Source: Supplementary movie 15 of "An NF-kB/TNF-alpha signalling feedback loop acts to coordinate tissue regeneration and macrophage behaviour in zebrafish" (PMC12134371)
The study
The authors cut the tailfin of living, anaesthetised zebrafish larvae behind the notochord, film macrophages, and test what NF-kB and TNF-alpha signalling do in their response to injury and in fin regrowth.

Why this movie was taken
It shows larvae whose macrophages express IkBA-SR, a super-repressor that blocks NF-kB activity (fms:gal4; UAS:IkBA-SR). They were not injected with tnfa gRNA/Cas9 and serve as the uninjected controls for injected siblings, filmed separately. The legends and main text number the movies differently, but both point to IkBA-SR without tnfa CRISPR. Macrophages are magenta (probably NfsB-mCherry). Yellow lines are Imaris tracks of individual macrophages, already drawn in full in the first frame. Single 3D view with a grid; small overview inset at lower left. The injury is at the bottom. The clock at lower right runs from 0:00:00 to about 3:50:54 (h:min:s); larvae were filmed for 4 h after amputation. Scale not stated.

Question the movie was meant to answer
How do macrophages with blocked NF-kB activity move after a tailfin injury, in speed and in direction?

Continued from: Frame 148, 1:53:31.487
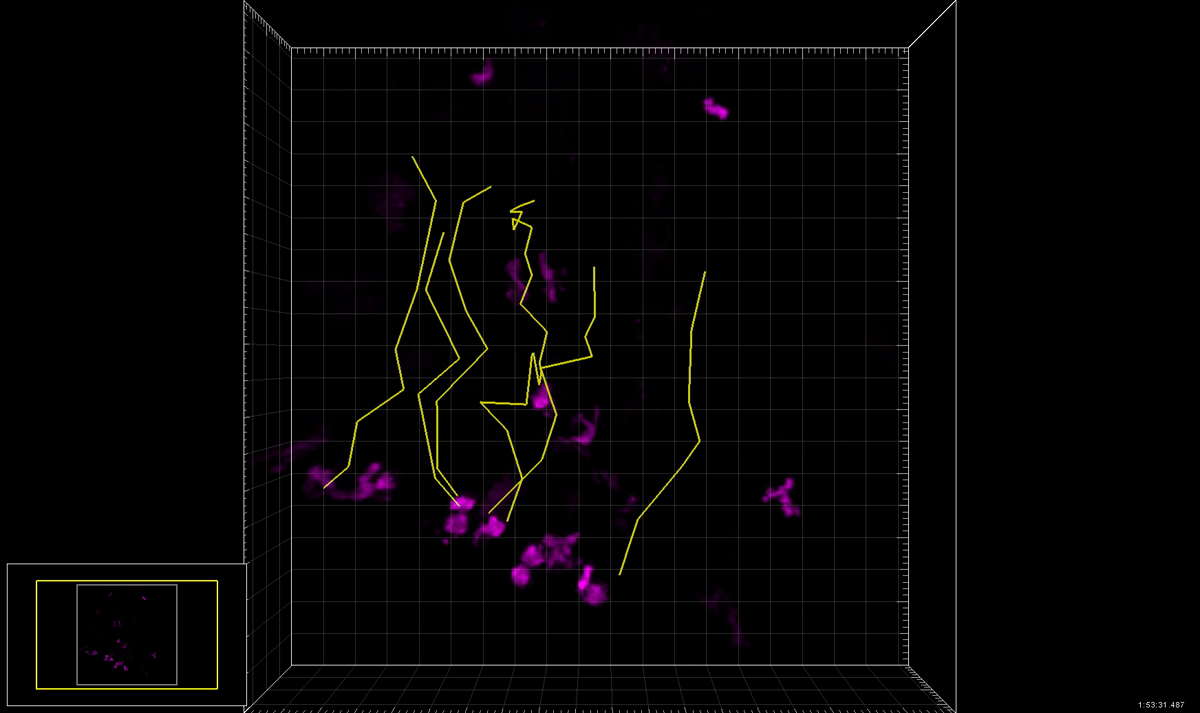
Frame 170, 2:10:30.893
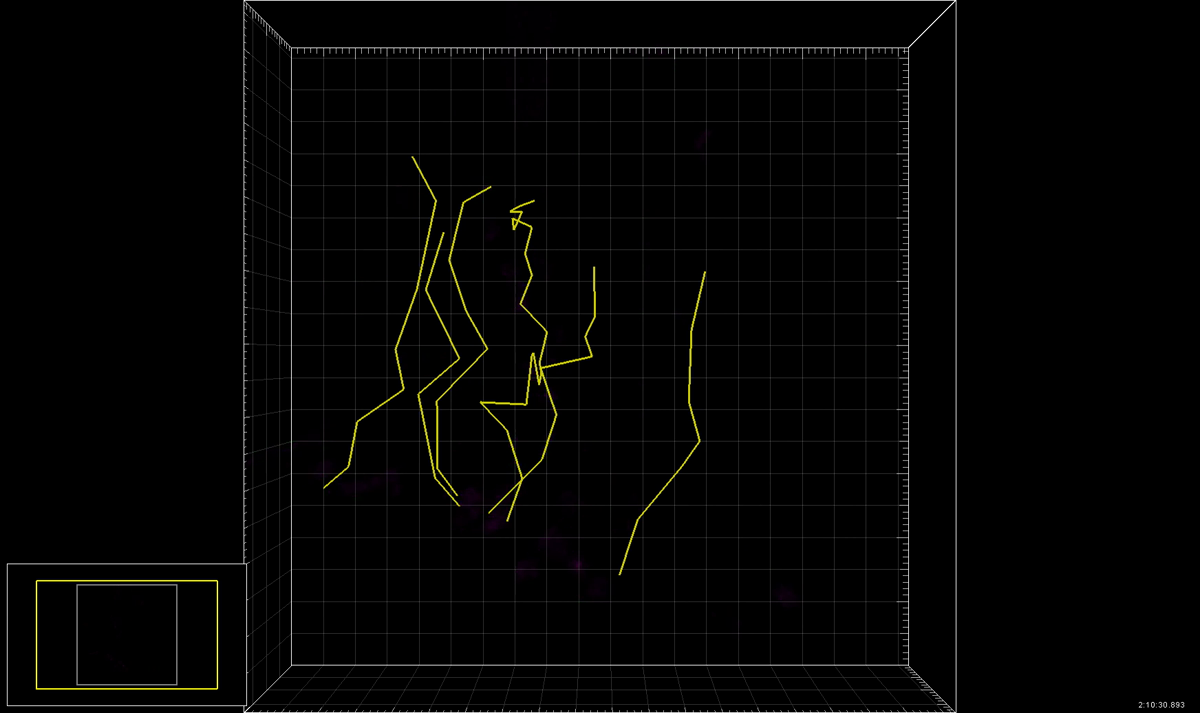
Macrophages with blocked NF-kB keep arriving unevenly until their signal abruptly collapses everywhere. Faint remnants persist where row cells and the outlying opposite-side cell last stood, so this is almost certainly a lapse in imaging, such as lost focus or excitation, rather than mass death or departure.

Before that, the opposite-side macrophage draws in its arms and moves about three grid squares straight woundward, holding its heading after the earlier swings. One trunk cell advances about three squares while its counterpart across the fin gains about one, so pace still differs between cells.

In the mid-fin, two slender macrophages shorten and press together with little progress. The ring-shaped cell opens within minutes into a branched one and slips sideways past its stalled neighbour, favouring transient ruffling over a lasting vacuole. That neighbour resolves into two small bodies, perhaps touching cells or one stretched cell. Row cells spread and round up but hold their place, consistent with local retention near the wound.

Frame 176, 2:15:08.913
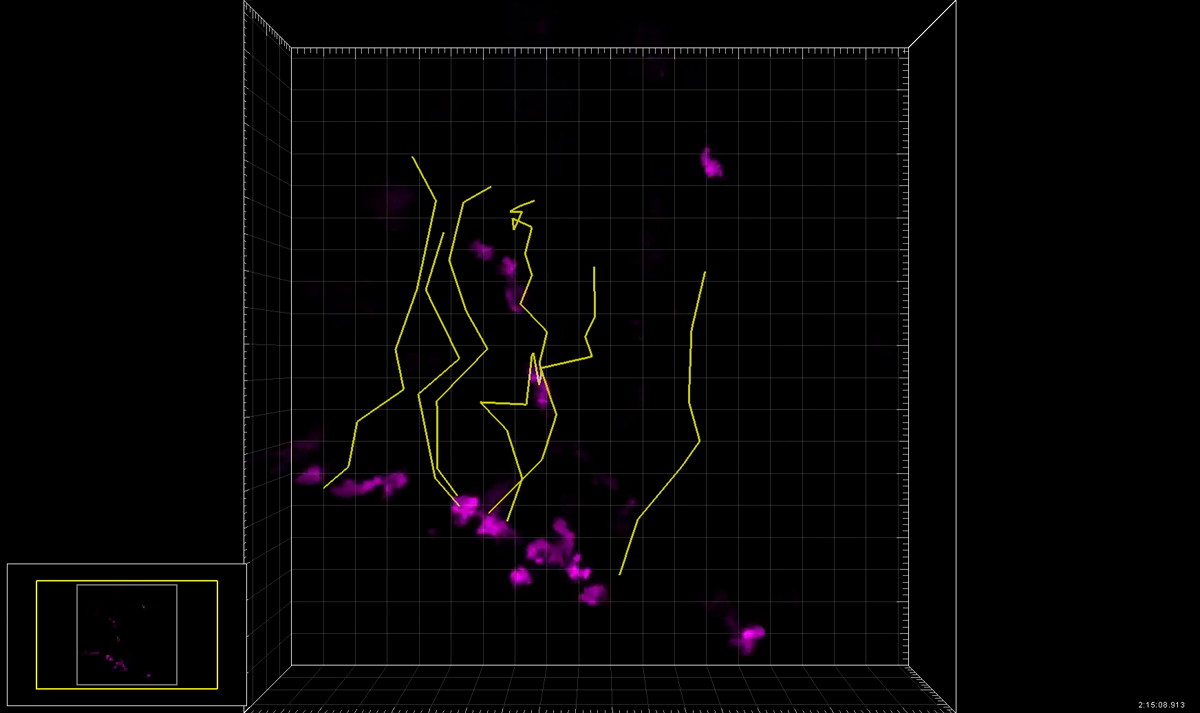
The macrophages were still there throughout the blackout: their signal is back at nearly full strength at the very next time point, four to five minutes later, too soon for a whole population to re-enter the fin or make new fluorescent protein. This confirms an imaging lapse covering a single time point, though fast turns around it are lost.

Macrophages with blocked NF-kB still combine retention near the wound with active crawling elsewhere. The row cells reappear almost exactly where their faint remnants lay. The outlying opposite-side macrophage moves about one grid square woundward and one toward the midline, and now touches a dim body that has sat there since the start, so the faint extension behind it is probably not its own tail. It has stopped heading straight for the wound and turned inward again, perhaps following a local cue or the wound margin.

The trunk cell on that side gains less than one square. In the upper mid-fin, the macrophage that had been coming down from the trunk now stands beside the clustered cells, making three bodies. Lower down, the branched cell that slipped past its neighbour can no longer be picked out; it may have joined the row.

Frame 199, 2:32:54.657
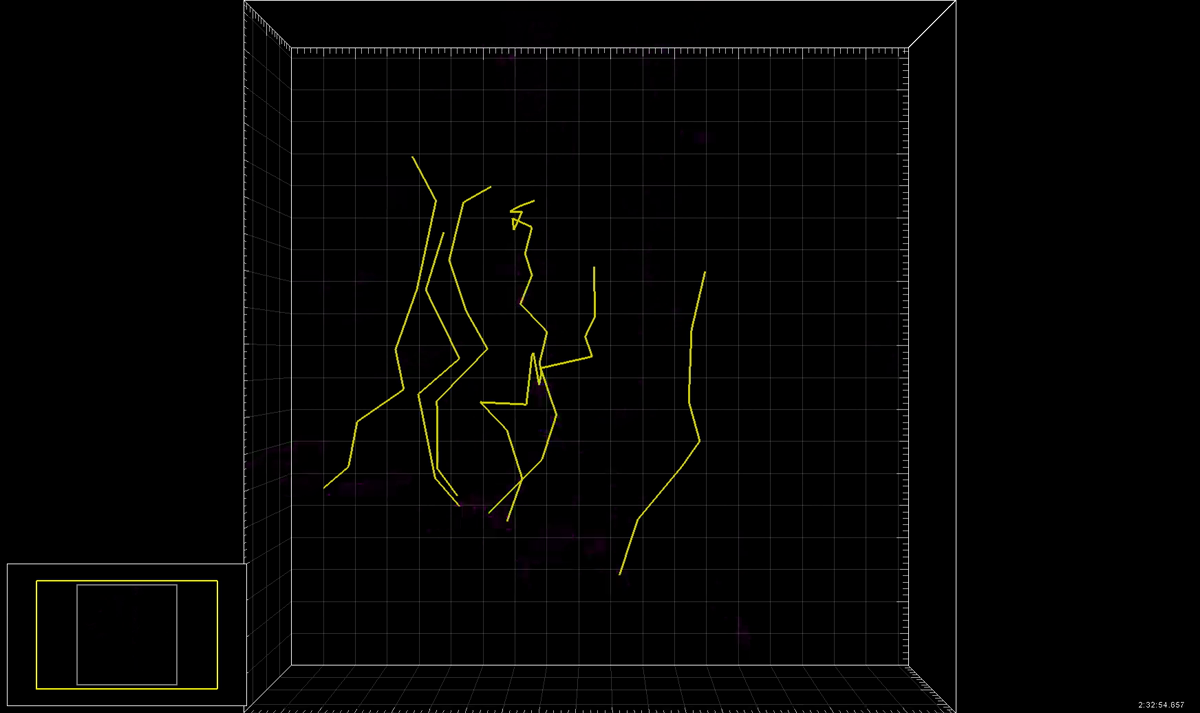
Macrophages with blocked NF-kB now mostly hold and remodel rather than travel. The trunk cell opposite the flank rounds up and backs off nearly one grid square from the wound while row cells stay put, so this is cell movement rather than drift. It has probably lost polarity where the cue is weak, although a short reversal is also normal searching. The outlying opposite-side macrophage draws into a compact body and stalls.

In the mid-fin, the upper cells gather into one cluster. Below them, a slender body resolves into two parts, probably two cells, and the leading part branches and gains about one square woundward. New signal appears at the trunk edge, suggesting supply continues.

Within the row, one cell pulls in an arm and neighbours close up, while an end cell slides under one square along the row, so retention still allows local crawling.

The signal then collapses everywhere within minutes, leaving faint remnants in place: probably another imaging lapse, not cell loss.

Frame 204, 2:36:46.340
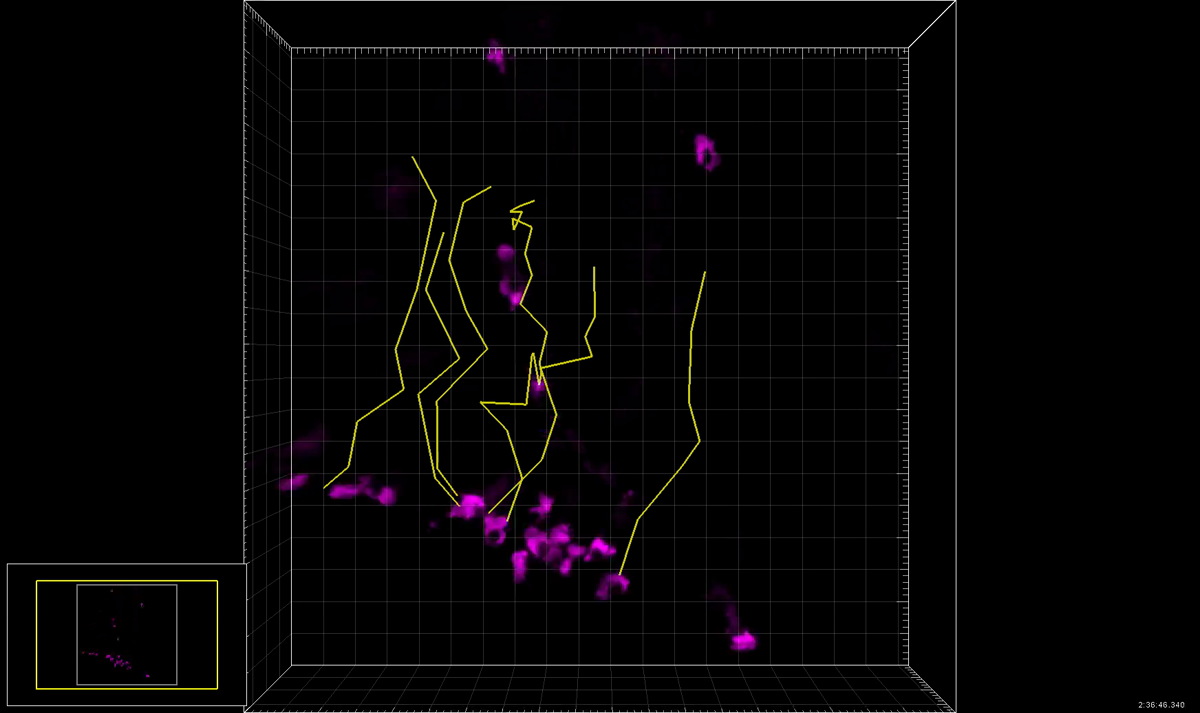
Macrophages with blocked NF-kB have kept their positions along the wound: when signal returns in one step, the row cells reappear where their faint remnants lay. That confirms another imaging lapse, not cell loss. The remnants stay unchanged until then, probably one dim time point held on screen, so movements during the gap cannot be followed.

One mid-fin macrophage has probably completed its approach. The branched cell that had just set off is gone from its place, and a new compact body lies about two and a half grid squares woundward, at the edge of the central row cluster. A body budding off the cluster could look similar.

Compared with the remnants, the row shows almost no common shift, while the trunk cell opposite the flank lies about half a grid square closer to the wound and has become hollow-looking. Its earlier retreat therefore looks more like brief searching than lasting loss of polarity; the ring could be ruffling or a vacuole. The outlying opposite-side macrophage stays compact against the old dim body.

In the mid-fin, the upper cluster resolves into a round body and an elongated one, probably separate cells in loose contact. A bright macrophage at the trunk edge supports continuing supply.

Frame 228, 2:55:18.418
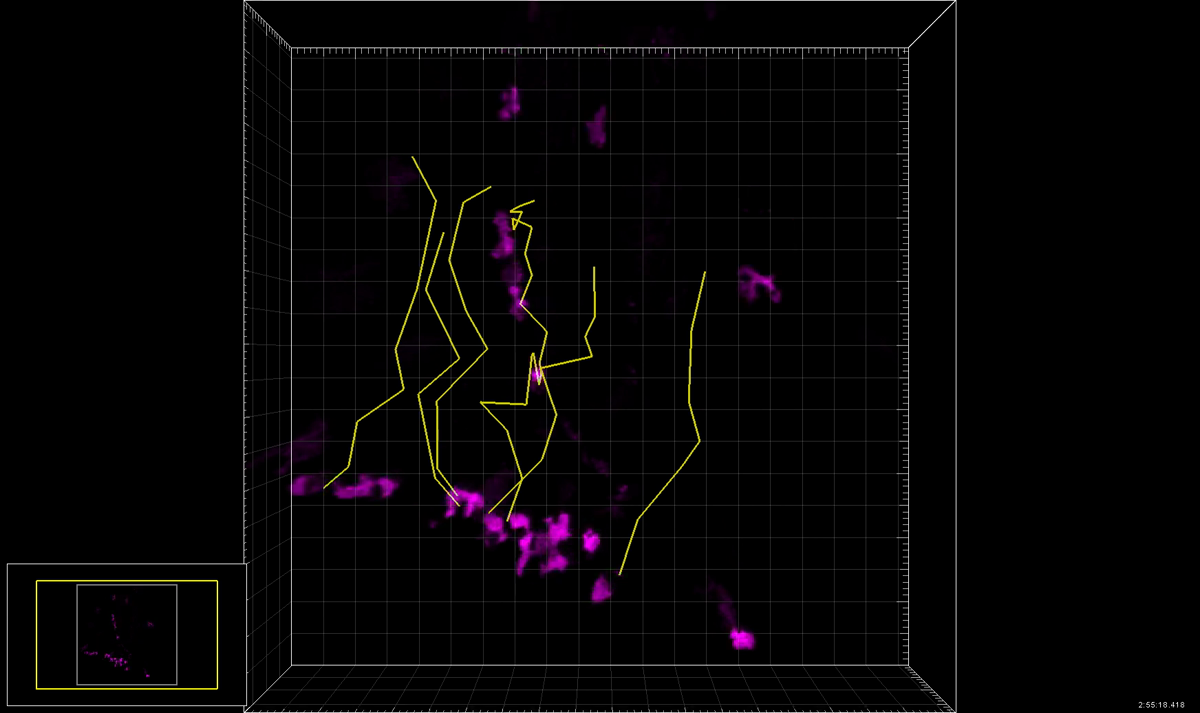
Macrophages with blocked NF-kB can still go from searching to fast, wound-directed crawling nearly three hours into the recording. The trunk cell opposite the flank, which had retreated, first barely moves, then splays arms and swings outward, and finally turns woundward. It gains about four grid squares, with a net outward offset of one to two. Its hollow shape disappears within minutes, favouring ruffling over a lasting vacuole. Polarity was therefore recoverable, although the heading stays indirect, perhaps because the cue is weak or patchy there.

Supply continues: a new macrophage enters from the trunk and advances about three squares, overtaking in pace a neighbour that gains about one and a half.

The mid-fin pair touches, separates and stretches without net progress, so its shape changes are not driving travel. Row cells also rearrange locally: the newly arrived compact body merges into the central cluster, a long cell beside it joins too, and another rounds up apart. The outlying opposite-side macrophage stays put, so retention extends beyond the main row.

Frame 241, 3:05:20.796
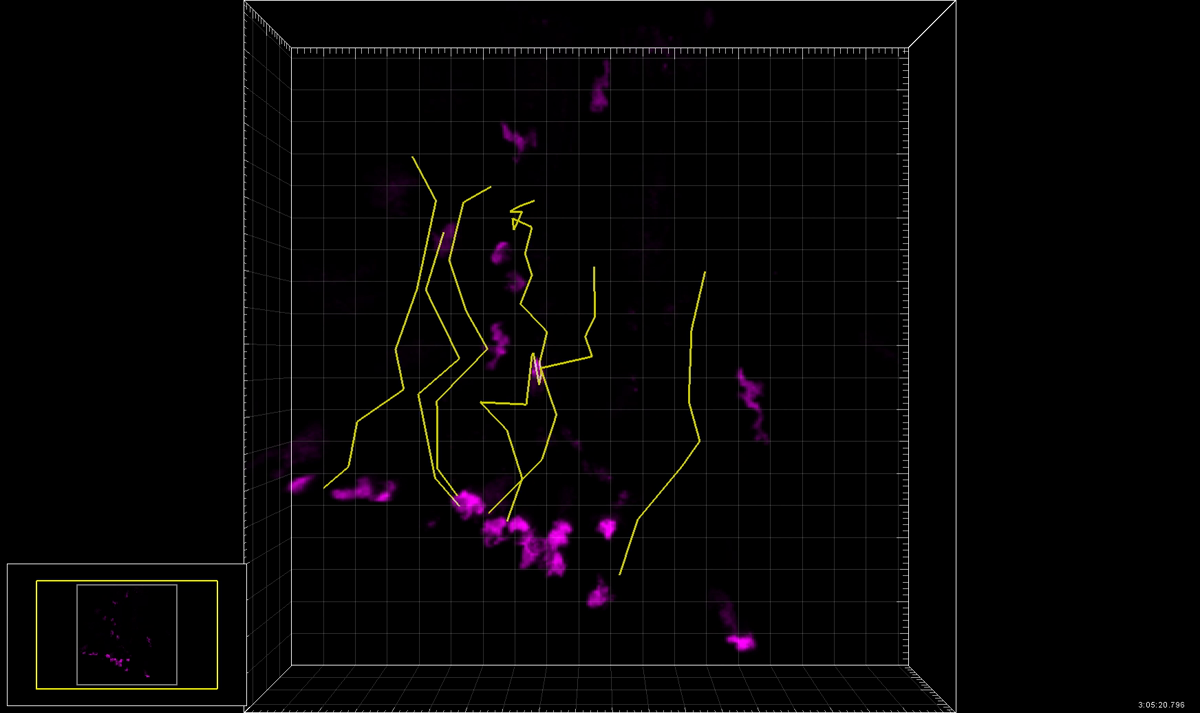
Macrophages with blocked NF-kB still cover ground three hours into the recording, but their headings differ from cell to cell. The trunk cell opposite the flank gains almost four grid squares woundward, swinging inward and then back outward as it becomes long and thin. It therefore sustains the crawl it resumed earlier, probably with polarity that corrects its heading as cues vary.

The mid-fin pair now resolves into at least four bodies, so calling it a pair was too simple. The lowest leaves and moves about one and a half squares woundward, while a dim neighbour stays put. The uppermost disappears as a dim body appears toward the flank: probably one cell moving sideways, though a newcomer is possible.

Near the trunk, one macrophage advances about one square while another backs off by the same amount, so entry into the fin does not guarantee a steady course. In the row, a rounded cell briefly bridges to the central cluster, then withdraws half a square, suggesting transient contact rather than lasting adhesion. Other row cells compact in place.

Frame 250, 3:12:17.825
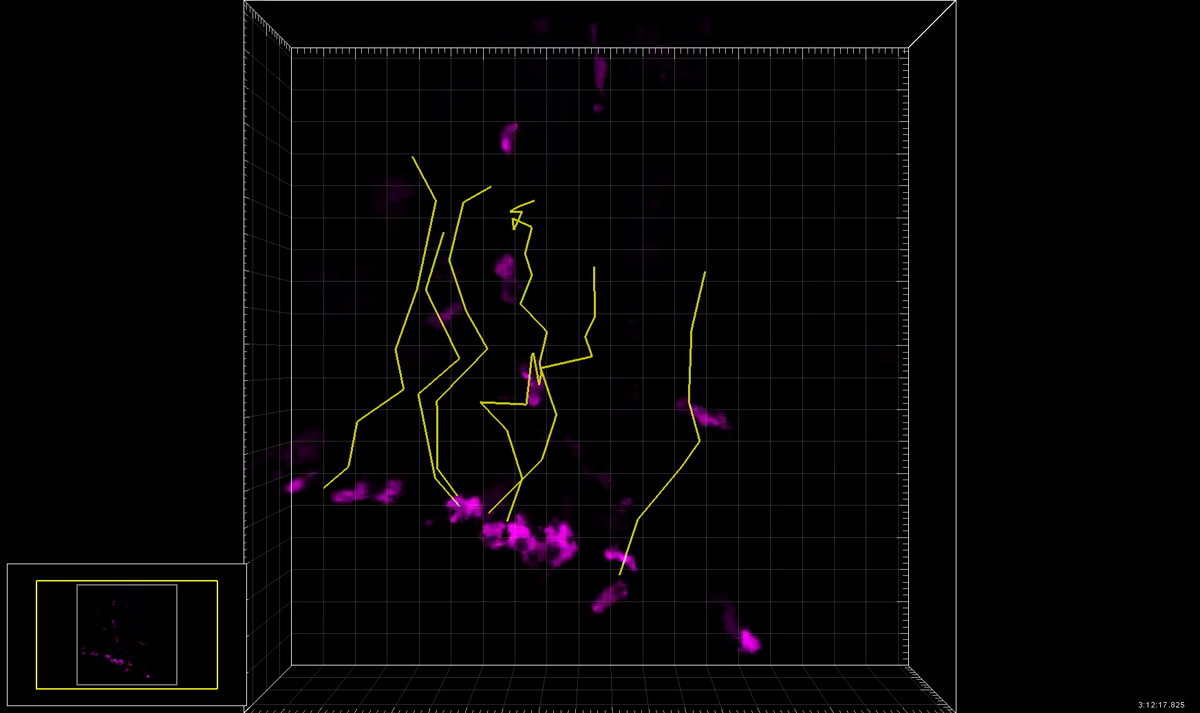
Macrophages with blocked NF-kB remain motile, but several turn or reverse, so headings are now less stable than in the first wave. The trunk cell opposite the flank first gains just over one grid square woundward, drawing its long body into short arms, then swings inward and gives back about half of that, ending crosswise to its route. Its crawl is therefore less sustained than I suggested, perhaps as competing protrusions answer a patchy cue.

The dim cell toward the flank does the opposite, advancing steadily over two squares woundward. Near the trunk, one slender macrophage apparently comes forward more than a square, then retreats about two, although a swap between cells could look the same.

The mid-fin cells pair up by contact: the lower one advances a square, then probably moves sideways against its dim neighbour. In the row, the rounded cell extends a protrusion woundward and follows it by one square, while the next cell elongates toward it. The central cluster compacts without leaving, so retention near the wound still allows local crawling.

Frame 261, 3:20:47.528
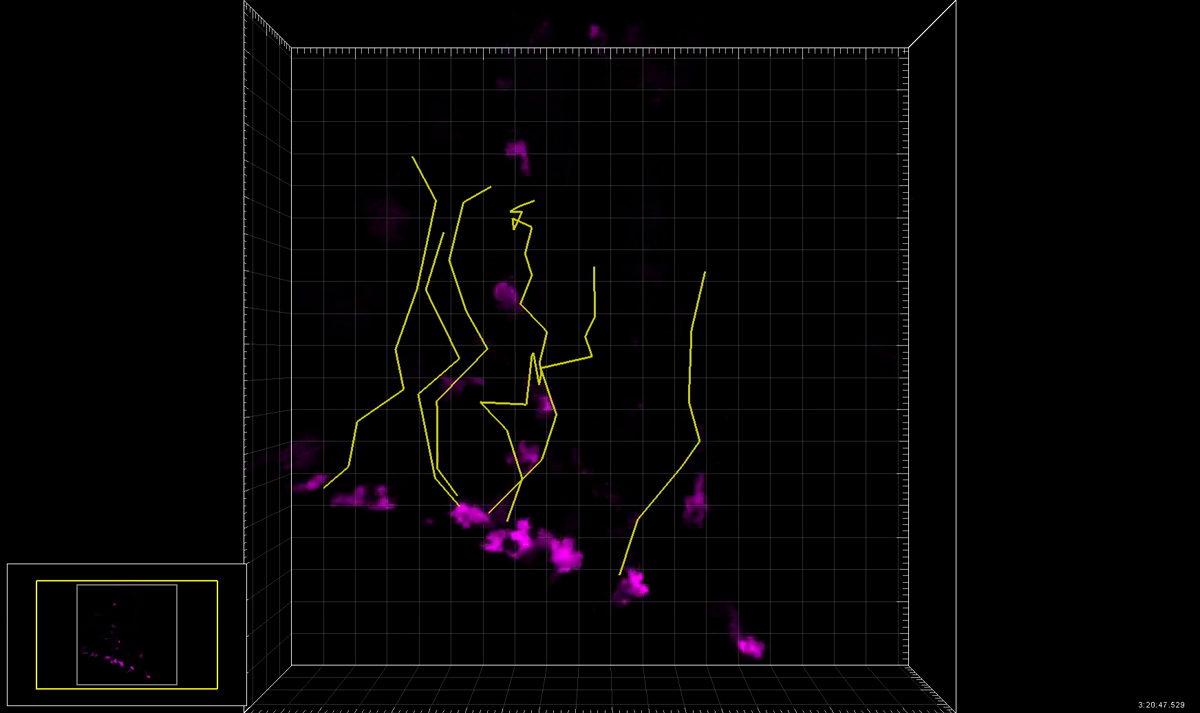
Macrophages with blocked NF-kB turn woundward again, so the earlier reversals look like brief searching rather than lost guidance. The trunk cell opposite the flank, which had ended crosswise, splays several arms and then narrows along the wound axis, gaining nearly three grid squares. It has probably settled competing protrusions into one front. The fin itself has begun to slide woundward, by over half a square toward the trunk and less near the row, judging by the dim stationary bodies; this is too little to explain that run.

The dim cell toward the flank also gains about two squares, roughly one and a half of them its own, stretching sideways on the way. In the mid-fin, the touching pair comes apart: one cell reaches just short of the row, about two squares on, while its partner only keeps pace with the tissue, so contact did not hold them together. The slender cell near the trunk still retreats, by more than a square against the slide, so headings remain mixed.

Row cells keep local motility. Toward the outlying cell, one row macrophage slides nearly a square woundward and meets its dimmer neighbour, a flank pair closes up, and a cell loosens from the central cluster. The outlying cell hardly moves.

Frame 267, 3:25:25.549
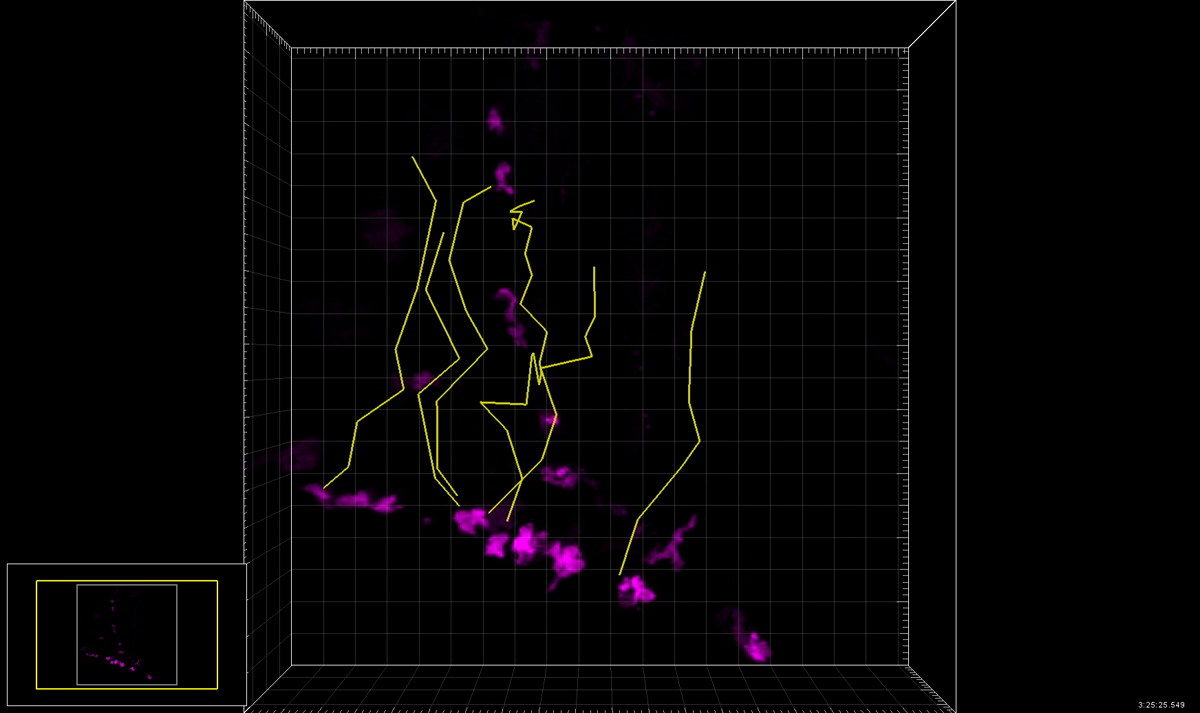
Macrophages with blocked NF-kB keep crawling woundward, while some turn sideways. The trunk cell opposite the flank opens from a narrow body into a three-armed one and gains almost one and a half grid squares, swinging inward toward the row. It has resumed exploring with several protrusions without losing its overall course.

The tissue continues to slide woundward, by about a third of a square in the upper fin, so short moves there need caution. The rounded upper mid-fin cell stretches almost a square woundward while its rear stays put, so only about half a square of that is real extension, as expected when a new front forms before the back retracts. Near the trunk, the retreating slender cell has left the view, while two macrophages closer to the midline move up to a square woundward, part of it tissue slide. By contrast, the mid-fin cell just short of the row slides about a square sideways, and the dim flankward cell gathers into a compact body and shifts outward.

In the row, the central cluster separates into two bodies where it had enclosed a hole, which therefore looks more like a gap between cells than a vacuole. The flank pair joins into a chain, so row cells exchange contacts while staying near the wound.

